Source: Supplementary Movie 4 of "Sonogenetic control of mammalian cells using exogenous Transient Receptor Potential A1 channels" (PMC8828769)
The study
The authors express candidate channel proteins, among them the human ion channel TRPA1, in cultured cells and in mouse brain, and test what 7 MHz ultrasound does to cells with and without them, using calcium imaging, electrophysiology and muscle recordings.

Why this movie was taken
It shows the control condition for the neuron experiments. These are mouse embryonic (E18) cortical neurons in culture, 10-11 days in vitro, infected with AAV9-Cre only, without the human TRPA1 vector. They also carry the calcium sensor GCaMP6f, which brightens when calcium rises. The signal is shown in false colour as change in fluorescence (blue low, red high). There is a single panel, filmed through a 40x water dipping objective at about 16.6 frames per second. One 100 ms pulse (2.5 MPa, 7 MHz) is delivered at 20 s. The printed clock runs from 00:00 to 00:34 (the legend says seconds), and labels read "Pre-ultrasound" and "Post-ultrasound". Scale bar 20 µm.

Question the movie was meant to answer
Does calcium in neurons without the added channel change around an ultrasound pulse or not, and if so in which cells, when and how much?

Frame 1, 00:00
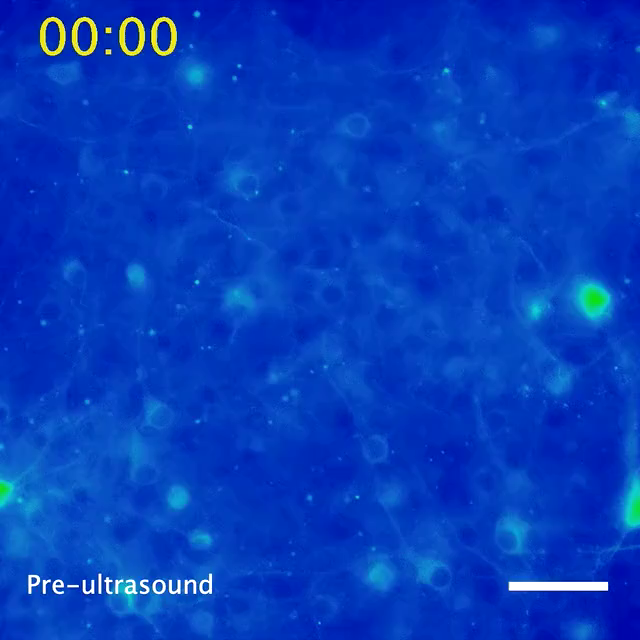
Cultured cortical neurons, 10-11 days in vitro, lie here in a mesh of their own dendrites and axons, and at this moment most of them are at low GCaMP6f signal. Resting neurons hold cytosolic calcium near 100 nM by pumping it out and into the ER. When they fire, voltage-gated channels and, at synapses, NMDA receptors let calcium in, and GCaMP6f typically brightens within tens to hundreds of milliseconds and fades over about a second. By this age, cortical cultures usually have working synapses and often burst spontaneously, so activity before the pulse is possible.

Many somata appear as dim rings around a darker centre, as expected for a sensor kept out of the nucleus, and thin neurites run faintly between them. A few cells stand out, including one rounded soma and two at the field edges, one with processes attached. They could be active, but heavy sensor expression or poor health with calcium overload would look the same in one frame; filled, ringless somata may also be out of focus.

The pulse at 20 s will test whether native machinery, such as endogenous mechanosensitive channels, responds without human TRPA1. A response would need to stand out from spontaneous firing by its timing.

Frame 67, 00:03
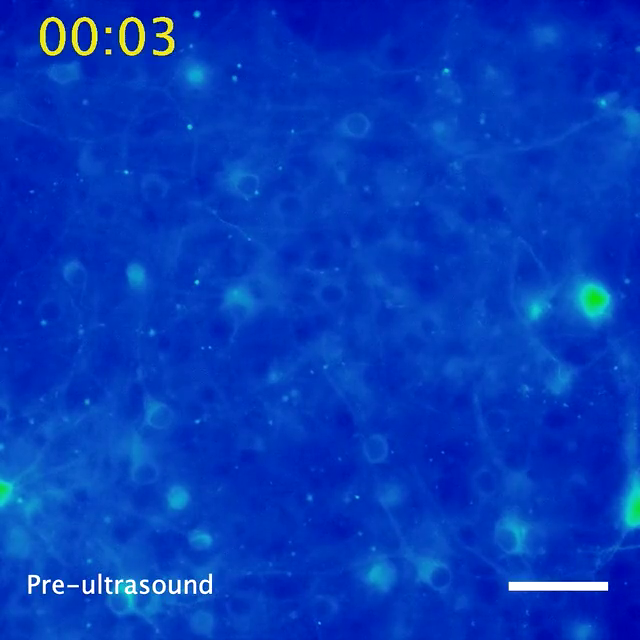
The network stays at rest over these three seconds, with no burst sweeping it, but a few cells fire sparsely. A filled soma near the scale bar brightens faintly at about 0.7 s and again near 3.6 s. The edge cell with processes near the label fades over the first second, as if clearing an earlier calcium load, then makes two small rises, at about 1.7 and 3.6 s. Each rise takes a few frames, as GCaMP6f would after one or a few spikes, and calcium entering through voltage-gated channels is the likely source.

Most ring-shaped somata and the processes between them hold their level, so calcium entry and removal are probably in balance there. The round cell and the opposite edge cell stay bright without such transients, which fits heavy sensor expression, lasting calcium overload, or firing fast enough to fuse into a plateau.

Because unchanging cells stay visible, the display seems to retain resting fluorescence, so brightness differences between cells need not mean calcium differences. Changes within each cell are the better guide to a response at 20 s.

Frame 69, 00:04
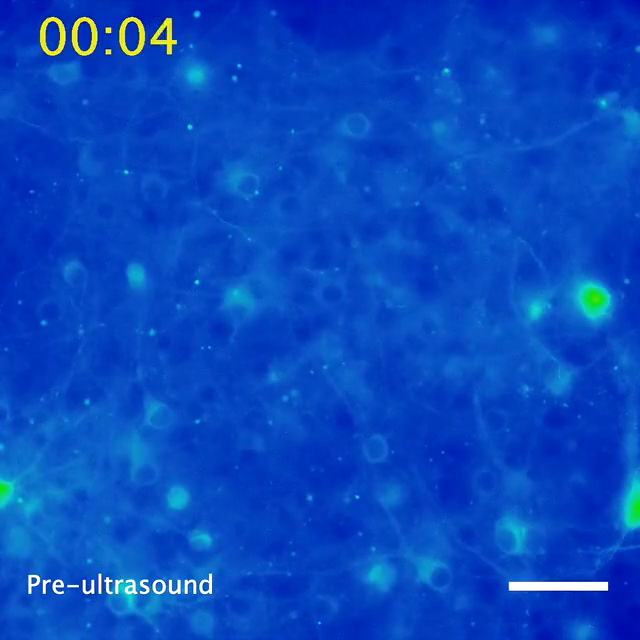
The neurons give no sign of a calcium response here, although the whole field steps brighter at the end of the interval. GCaMP6f signal jumps within one frame, about 60 ms, by nearly the same amount in the haze, the ring-shaped somata, the bright round cell and the cell-poor gaps, whatever their starting level.

Calcium would not do this. Network activity recruits particular cells and processes, spares others, and usually takes several frames to build even when recurrent excitation spreads it quickly. An equal offset in active, silent and empty regions points to a change in lamp, camera or display instead. Resting calcium in these cells has therefore probably not changed. Later rises should be judged within single cells against this new background. Ultrasound is not involved, since the pulse comes at 20 s.

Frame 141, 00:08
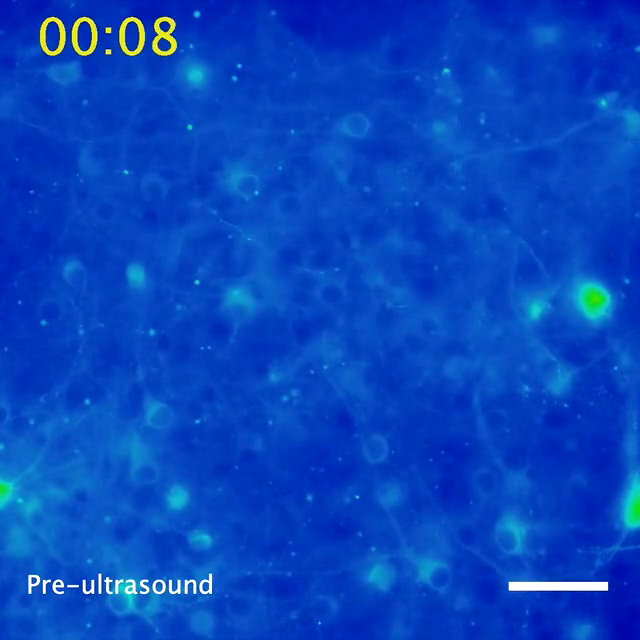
The edge cell near the label fires a small spontaneous transient about 14 s before the pulse, while most neurons stay at rest. Its GCaMP6f signal climbs over a few tenths of a second near 5.6 s and fades over about the next second, and the filled soma near the scale bar rises weakly at about the same time. One or a few spikes opening voltage-gated calcium channels would do this, with pumps and sodium-calcium exchange then clearing the load. The near-coincidence hints at shared synaptic input, but two cells could also coincide by chance.

The activity does not spread: ring-shaped somata hold their level, and recurrent excitation evidently recruits no burst. The field-wide step at 00:04 persists with only a slow, slight downward drift, as expected of a changed background and unlike a calcium transient, which would have decayed by now.

The round cell and the opposite edge cell show no transient, which still favours heavy sensor expression or lasting calcium overload there.

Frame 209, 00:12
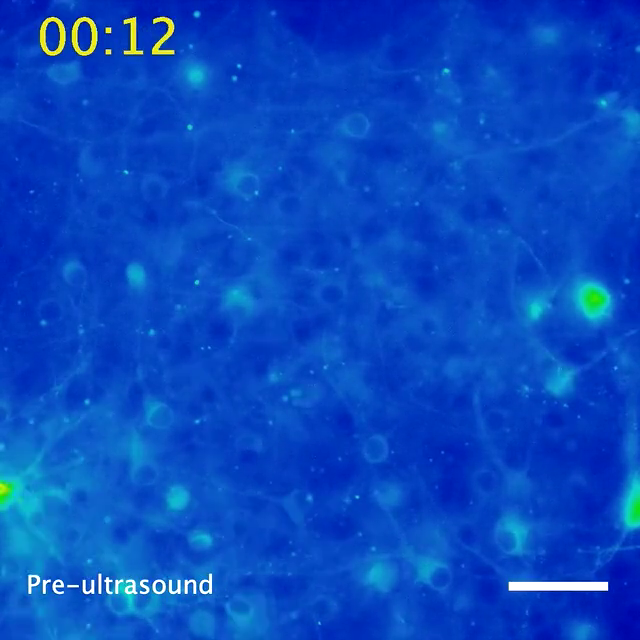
A subset of neurons now starts to fire together spontaneously, between seven and eight seconds before the pulse. Before that, sparse activity is limited to faint rises, such as one near 11.2 s in the soma below the bright round cell. Then, in the last fifth of a second or so, GCaMP6f signal rises abruptly in the edge cell near the label and in the processes around it. In the same step, a neuron with tapering processes emerges from the dark region toward the scale bar, a ring-shaped soma appears just beyond the label, and the soma below the round cell starts to strengthen. Most other somata hold their level.

This selective, cell-shaped rise cannot be a lamp change like the uniform step at 00:04. Action potentials probably opened voltage-gated calcium channels in these cells, and their near-coincidence suggests shared synaptic drive, although the links between them cannot be seen. The quiet majority may have received too little excitation to fire, or may respond too weakly to detect.

The round cell and the opposite edge cell remain steady. Coordinated activity without ultrasound is now established, so a response at 20 s must exceed it.

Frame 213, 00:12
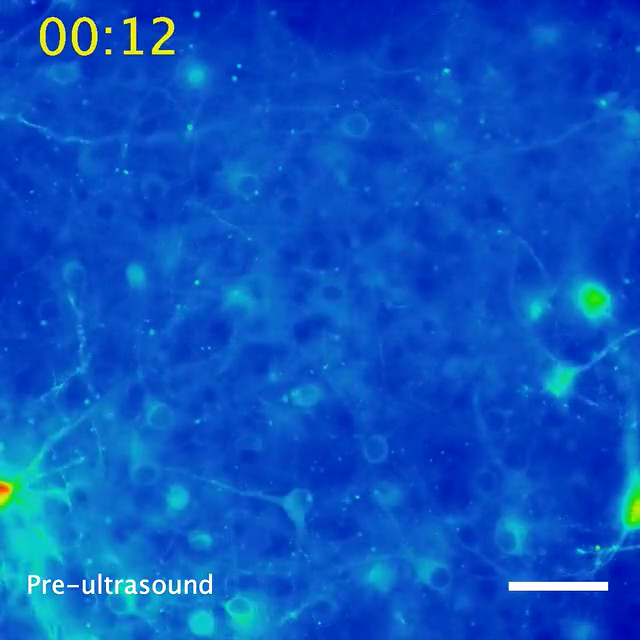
The spontaneous event is growing into a multi-cell burst, still about seven seconds before the pulse. Over roughly a quarter of a second, GCaMP6f signal climbs stepwise in the edge cell near the label, its dendrites, the tapering neuron, the soma below the round cell and two somata beyond the label. A central ring-shaped soma and a long neurite far from these cells also emerge. Single-spike GCaMP6f signals usually peak within about 0.1 s, so this continued climb suggests repeated spikes adding calcium faster than pumps remove it.

Neurites brighten along their visible length with no resolvable travelling front, as expected if spikes invade them faster than the camera samples. Beaded dendrites near the edge cell may reflect calcium in spines or varicosities. Shared recurrent excitation probably links these scattered cells, yet many ring-shaped somata remain quiet.

The opposite edge cell also rises, so my "steady" reading no longer holds; only the round cell stays fixed, consistent with overload or poor health.

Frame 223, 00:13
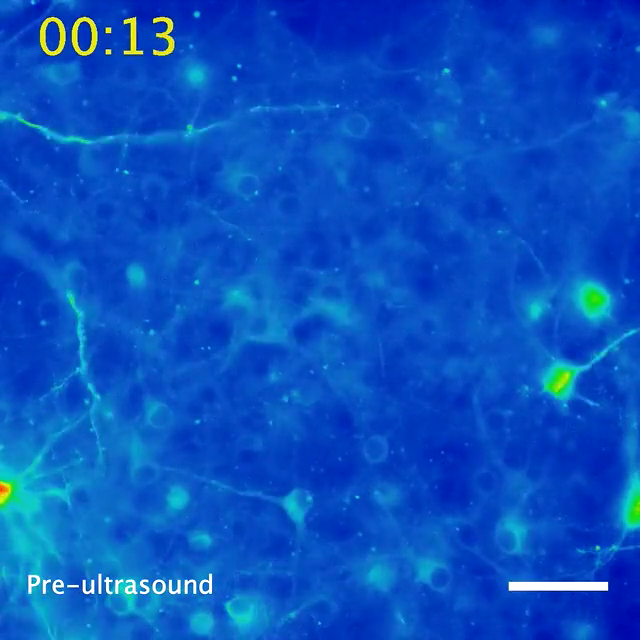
The burst is passing from its first participants to others: over about half a second, some neurons begin clearing calcium while others are still loading it. The opposite edge cell and the central ring-shaped soma, which peaked first, have already lost more than half of their GCaMP6f rise. The haze around the edge cell near the label and the two somata beyond the label follow, and that edge cell itself peaks and then falls. Meanwhile the soma below the round cell climbs strongly, about doubling its signal, along with its process, and its rise slows at the end. The long distant neurite also brightens along much of its visible length. Probably these later cells are firing more spikes, recruited by synaptic input from the early ones, although slower calcium clearance could also prolong their rise.

The beaded, branched dendrite rises and then holds while its neighbour, the edge cell, fades, and a blurred process running in from the field edge appears with it. It therefore probably belongs to a different neuron, lying partly out of focus. Blurred processes near the centre also emerge. Most ring-shaped somata stay quiet and the round cell barely changes, so recruitment remains selective, without ultrasound.

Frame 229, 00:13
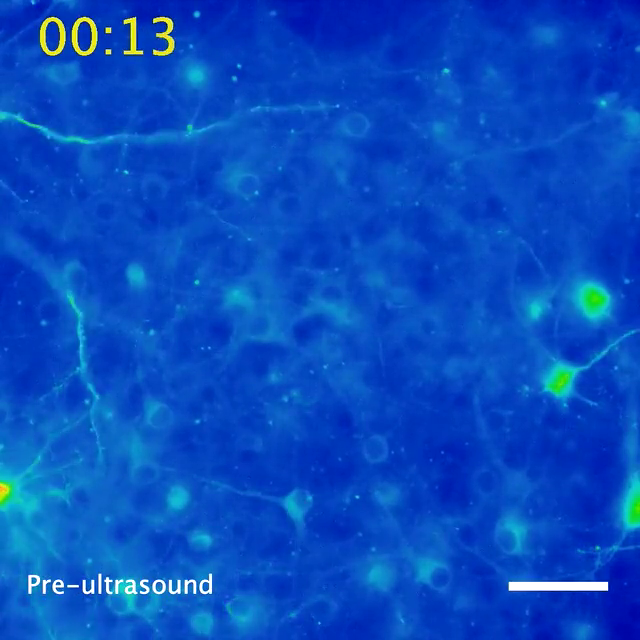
The burst is ending: over roughly a third of a second, both early and late participants shift from loading calcium to clearing it. GCaMP6f signal falls smoothly in the edge cell near the label, its dendrites and surrounding haze. The soma below the round cell, which had been climbing and then levelled off, now dims along with its process. The tapering neuron, the ring-shaped somata beyond the label and the blurred central processes fade too, and no new cell joins.

Firing has probably stopped or slowed enough for pumps and sodium-calcium exchange to outpace entry. In other cortical cultures, synaptic depression, calcium-activated potassium currents and inhibition end bursts, but calcium imaging alone cannot separate these here. The decline lags the last spikes because GCaMP6f releases calcium slowly.

The beaded dendrite and long distant neurite fade least, so these later-recruited processes may have fired longer or clear calcium more slowly. The round cell remains unchanged, which argues against a field-wide dimming.

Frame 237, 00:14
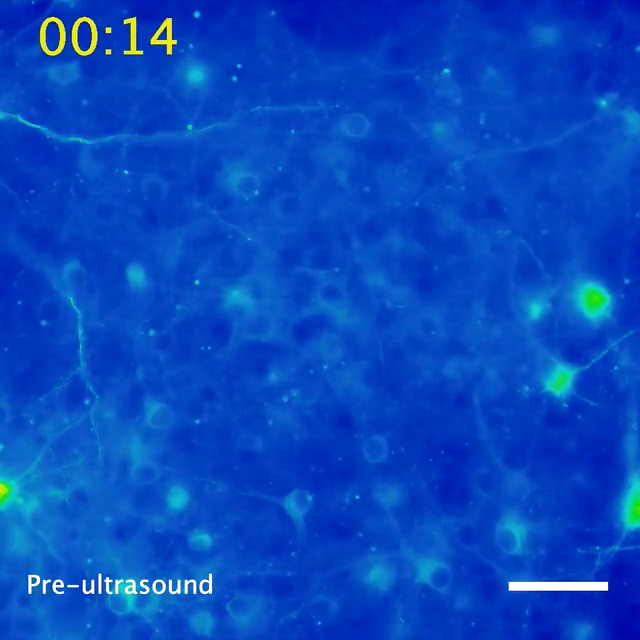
The network is recovering from the burst, now including its late participants: over about half a second the long distant neurite and the beaded dendrite, which had faded least, lose GCaMP6f signal steadily. The long neurite loses about half of its rise and the beaded dendrite less. This delayed but clear fall in the long neurite fits firing that simply ended later there, and weakens my alternative that it clears calcium unusually slowly. Both dim along their whole visible length, as expected if pumps and exchangers all along the membrane remove calcium locally.

The blurred process entering from the field edge fades only part way, so its neuron may have fired longest, or it may be a thicker process that empties more slowly.

The soma below the round cell and the tapering neuron also keep dimming with their processes. The edge cell near the label falls too but stays bright, so its clearance may be incomplete, or its resting signal high. No new cell joins, and the round cell holds. Synapses may still be depressed, which could lower excitability as the pulse approaches in about six seconds.

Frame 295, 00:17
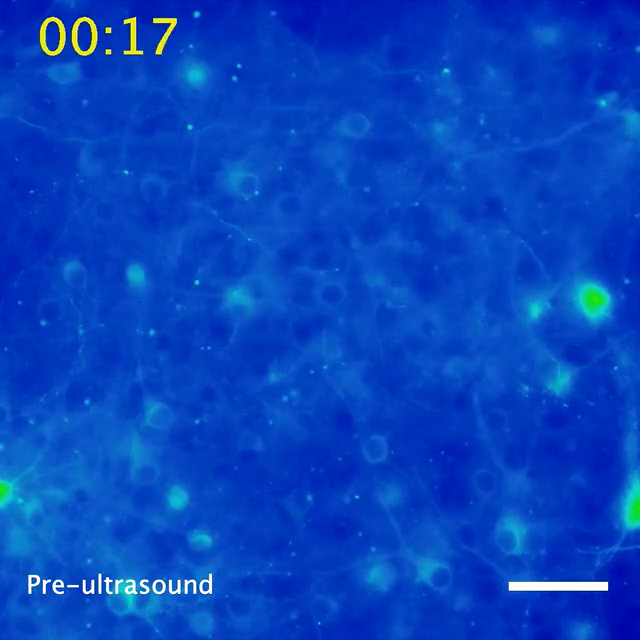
The neurons have cleared most of the burst's calcium and are back near rest about three seconds before the pulse. GCaMP6f signal falls quickest in the first second or so, then levels off. This slowing is expected when extrusion and ER uptake depend on how much calcium is left, although the sensor's own calcium release also shapes the tail. The tapering neuron and a ring-shaped soma beyond the label sink almost into the background, the soma below the round cell drops to a weak glow, and the long distant neurite becomes a faint trace. The beaded dendrite leaves mainly small puncta, perhaps varicosities where sensor is concentrated.

The edge cell near the label dims, then settles while still bright, which favours a high resting signal over unfinished clearance. The round cell and most ring-shaped somata do not change.

No second burst begins, so the pulse should meet a fairly quiet baseline. Calcium cannot show whether the synapses have recovered as well.

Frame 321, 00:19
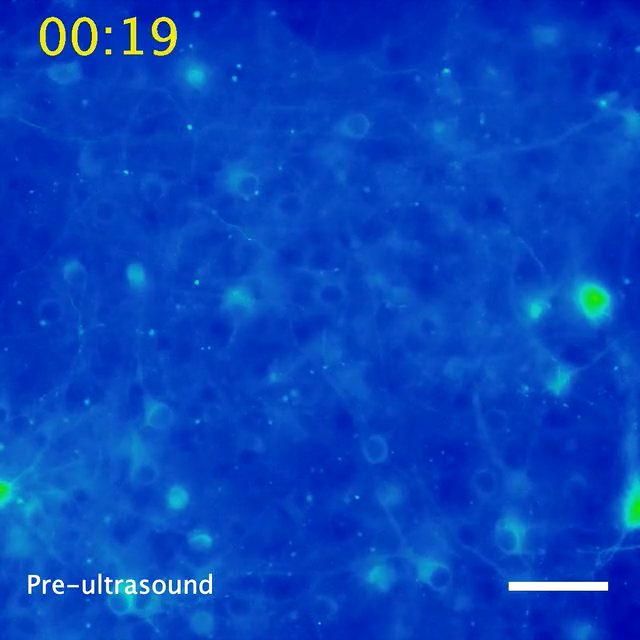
The network stays near rest in the last stretch before the pulse, but two neurons fire a little at about 18.1 s. The filled soma near the scale bar brightens clearly within a few frames, and the soma below the round cell rises slightly on top of its fading burst signal. Both fade over about the next second, as expected after one or a few spikes once pumps and sodium-calcium exchange clear the calcium. The soma below the round cell has therefore become active again on its own, without a burst and almost two seconds before any ultrasound.

Otherwise the thin processes, including the long distant neurite, fade only slightly further, and the tapering neuron and most ring-shaped somata hold nearly level. The edge cell near the label stays bright with little further loss, which strengthens the case for a high resting signal, from heavy sensor expression or raised resting calcium, over unfinished clearance.

This fairly quiet baseline makes even a modest response at 20 s easier to see. Sparse spontaneous firing could still coincide with the pulse by chance, so one rise would not prove that ultrasound caused it.

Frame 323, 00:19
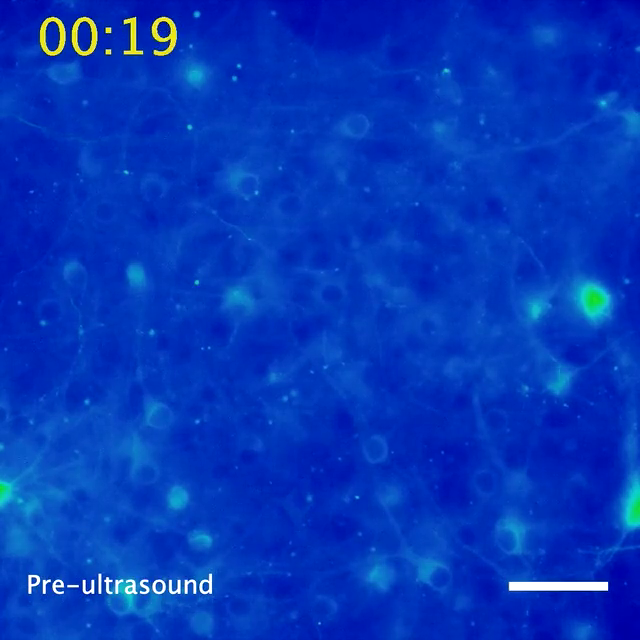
The neurons show no calcium response in this interval of about a tenth of a second. GCaMP6f signal drops across the whole field in two frames, by nearly the same amount in the neurite haze, ring-shaped somata and cell-poor gaps, and the bright cells dim as well. No soma or neurite brightens.

A true calcium fall is unlikely, since unconnected, already resting cells would have to lower calcium in the same instant, and GCaMP6f usually releases calcium over hundreds of milliseconds. The drop matches the uniform rise at 00:04 in size and pattern, with the opposite sign, and fine processes stay as sharp as before. Lamp, camera or display returning to its earlier setting therefore fits better than a focus shift. The label still reads "Pre-ultrasound", so nothing here ties the drop to the pulse. Any later rise should be judged against the level before this drop as well as after it, because simple recovery could look like calcium entry.

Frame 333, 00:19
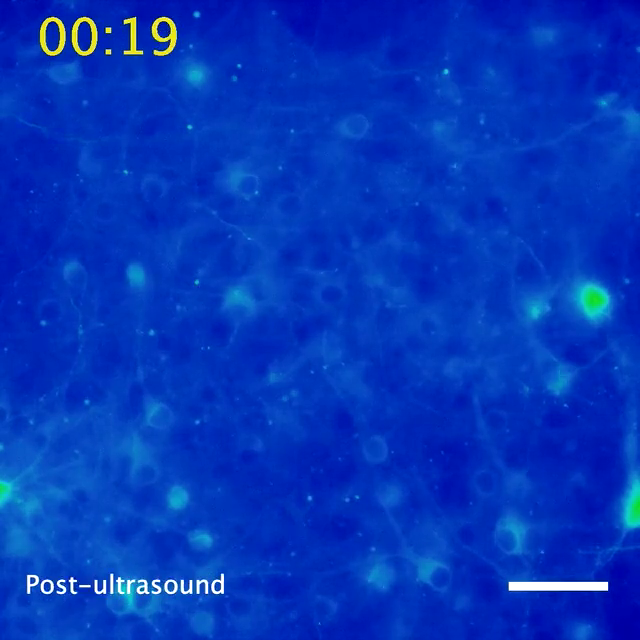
The neurons stay at rest up to the moment the label turns to "Post-ultrasound", and no soma or neurite shows a convincing calcium rise in the first labelled frame. The ring-shaped somata, the neurite haze and the tapering neuron hold the lower GCaMP6f level reached just before, and do not recover over more than half a second. This persistence fits a lasting change in lamp, camera or display rather than a flicker.

In the labelled frame itself, the opposite edge cell gains signal while the edge cell near the label and several small bright spots lose a little. Gain in one cell and loss in others within one frame is what a small movement of the culture would give, perhaps radiation force as the pulse begins. Calcium entry into a single cell cannot be excluded from one frame.

About 60 ms is too early to call a non-response. The pulse itself lasts 100 ms, and any native mechanosensitive channels would have to admit enough calcium themselves, or depolarise the cell enough to open voltage-gated calcium channels, before the sensor brightened. No burst was under way when the label changed, so a new rise should be easy to see.

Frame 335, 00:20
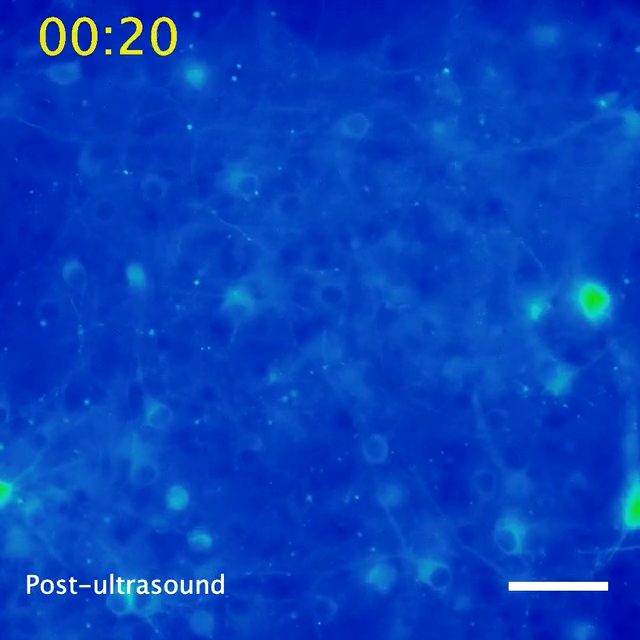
The culture seems to be pushed slightly by the pulse, and no neuron yet shows a clear calcium response in the first tenth of a second or so. The opposite edge cell brightens for a frame and falls part way back, while the edge cell near the label dims and recovers. Opposite, reversing changes that last about as long as the 100 ms pulse fit a brief movement of the culture, probably from radiation force.

As the clock reaches 00:20, GCaMP6f signal also lifts across most of the field, strongest on the side of the round cell and weakest near the label. The gaps between cells gain about as much as the somata, thin neurites gain less than the haze around them, and fine bright spots lose contrast. A small change of focus would produce this pattern. Synchronous calcium entry into many out-of-focus neurites could add to it and cannot be excluded here.

Calcium entry should sharpen into cell outlines over the next few hundred milliseconds. The lift has so far brought much of the field only back toward its level before the drop at 00:19.

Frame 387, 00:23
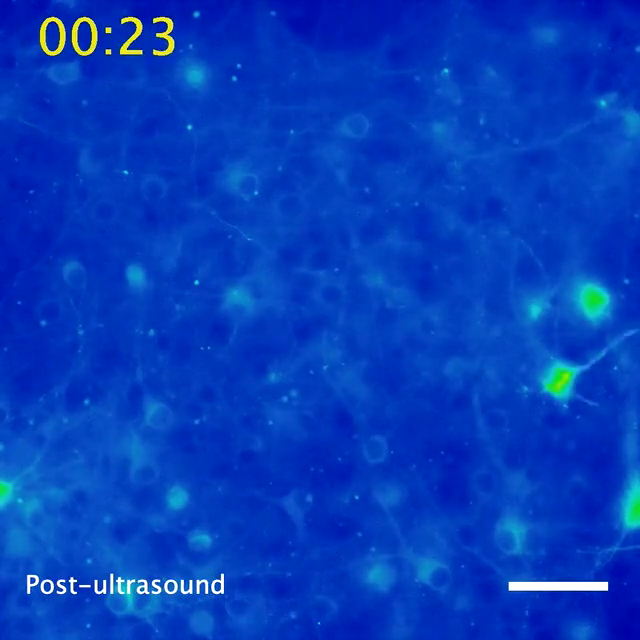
One neuron loads calcium soon after the pulse while most of the culture stays at rest. The soma below the round cell starts to brighten about 0.3 s after the pulse and climbs in steps to a peak about 1.3 s after it, together with its long process toward the field edge and its short lower branches. It partly clears, then rises higher by 00:23, nearly to its level in the burst. These waves suggest repeated bouts of spiking rather than one brief entry during the 100 ms pulse.

The timing allows a native response: in another study, cortical neurons without added channels responded to 300 kHz ultrasound after about 0.2 s and peaked near 1.7 s (PMC8789820). But this cell also fired in the burst and again at 18 s, so spontaneous firing explains it as well. Close to 00:23 the tapering neuron, both edge cells and a soma beyond the label rise weakly. All joined the earlier burst, so the same circuit may be starting a small one.

The broad lift at 00:20 does not reverse with the pulse. It creeps up for under a second to about the level before the 00:19 drop, then slides down over seconds without sharpening into cells, which argues against widespread strong calcium entry. A lasting focus change fits, though a weak diffuse calcium component remains possible. Most ring-shaped somata show no clear rise of their own.

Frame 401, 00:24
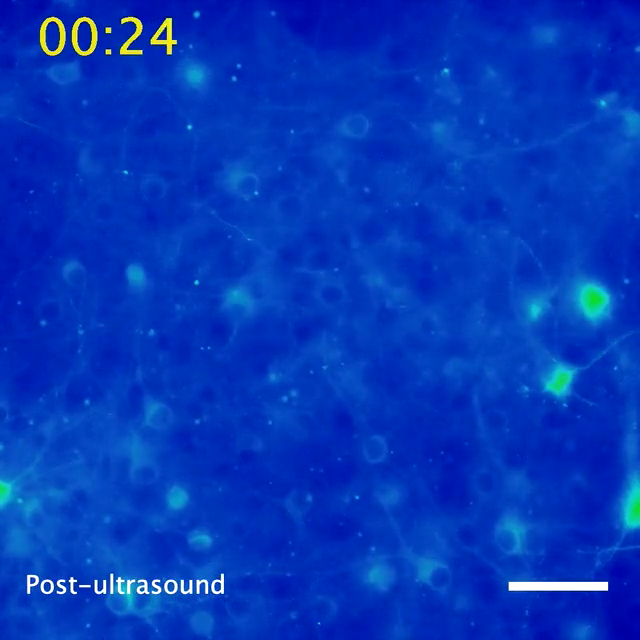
The neuron below the round cell is now clearing calcium, and its activity has not spread into a second burst. GCaMP6f signal falls smoothly for nearly a second in its soma, long process and short lower branches, with no new upward step, so its spiking has probably stopped or slowed enough for pumps and sodium-calcium exchange to outpace entry. The process sinks close to its surroundings while the soma stays bright, as expected if a thin neurite, with more membrane for its volume, empties faster.

The tapering neuron, which had faintly re-emerged, also fades almost into the background, and the edge cell near the label dims slightly. No other soma joins, so the second burst I suggested stayed small: recurrent excitation was probably too weak, perhaps because synapses were still partly depressed from the first one.

The decline comes over three seconds after the pulse and follows repeated rises in a cell already active before it, which fits spontaneous firing at least as well as a response to ultrasound.

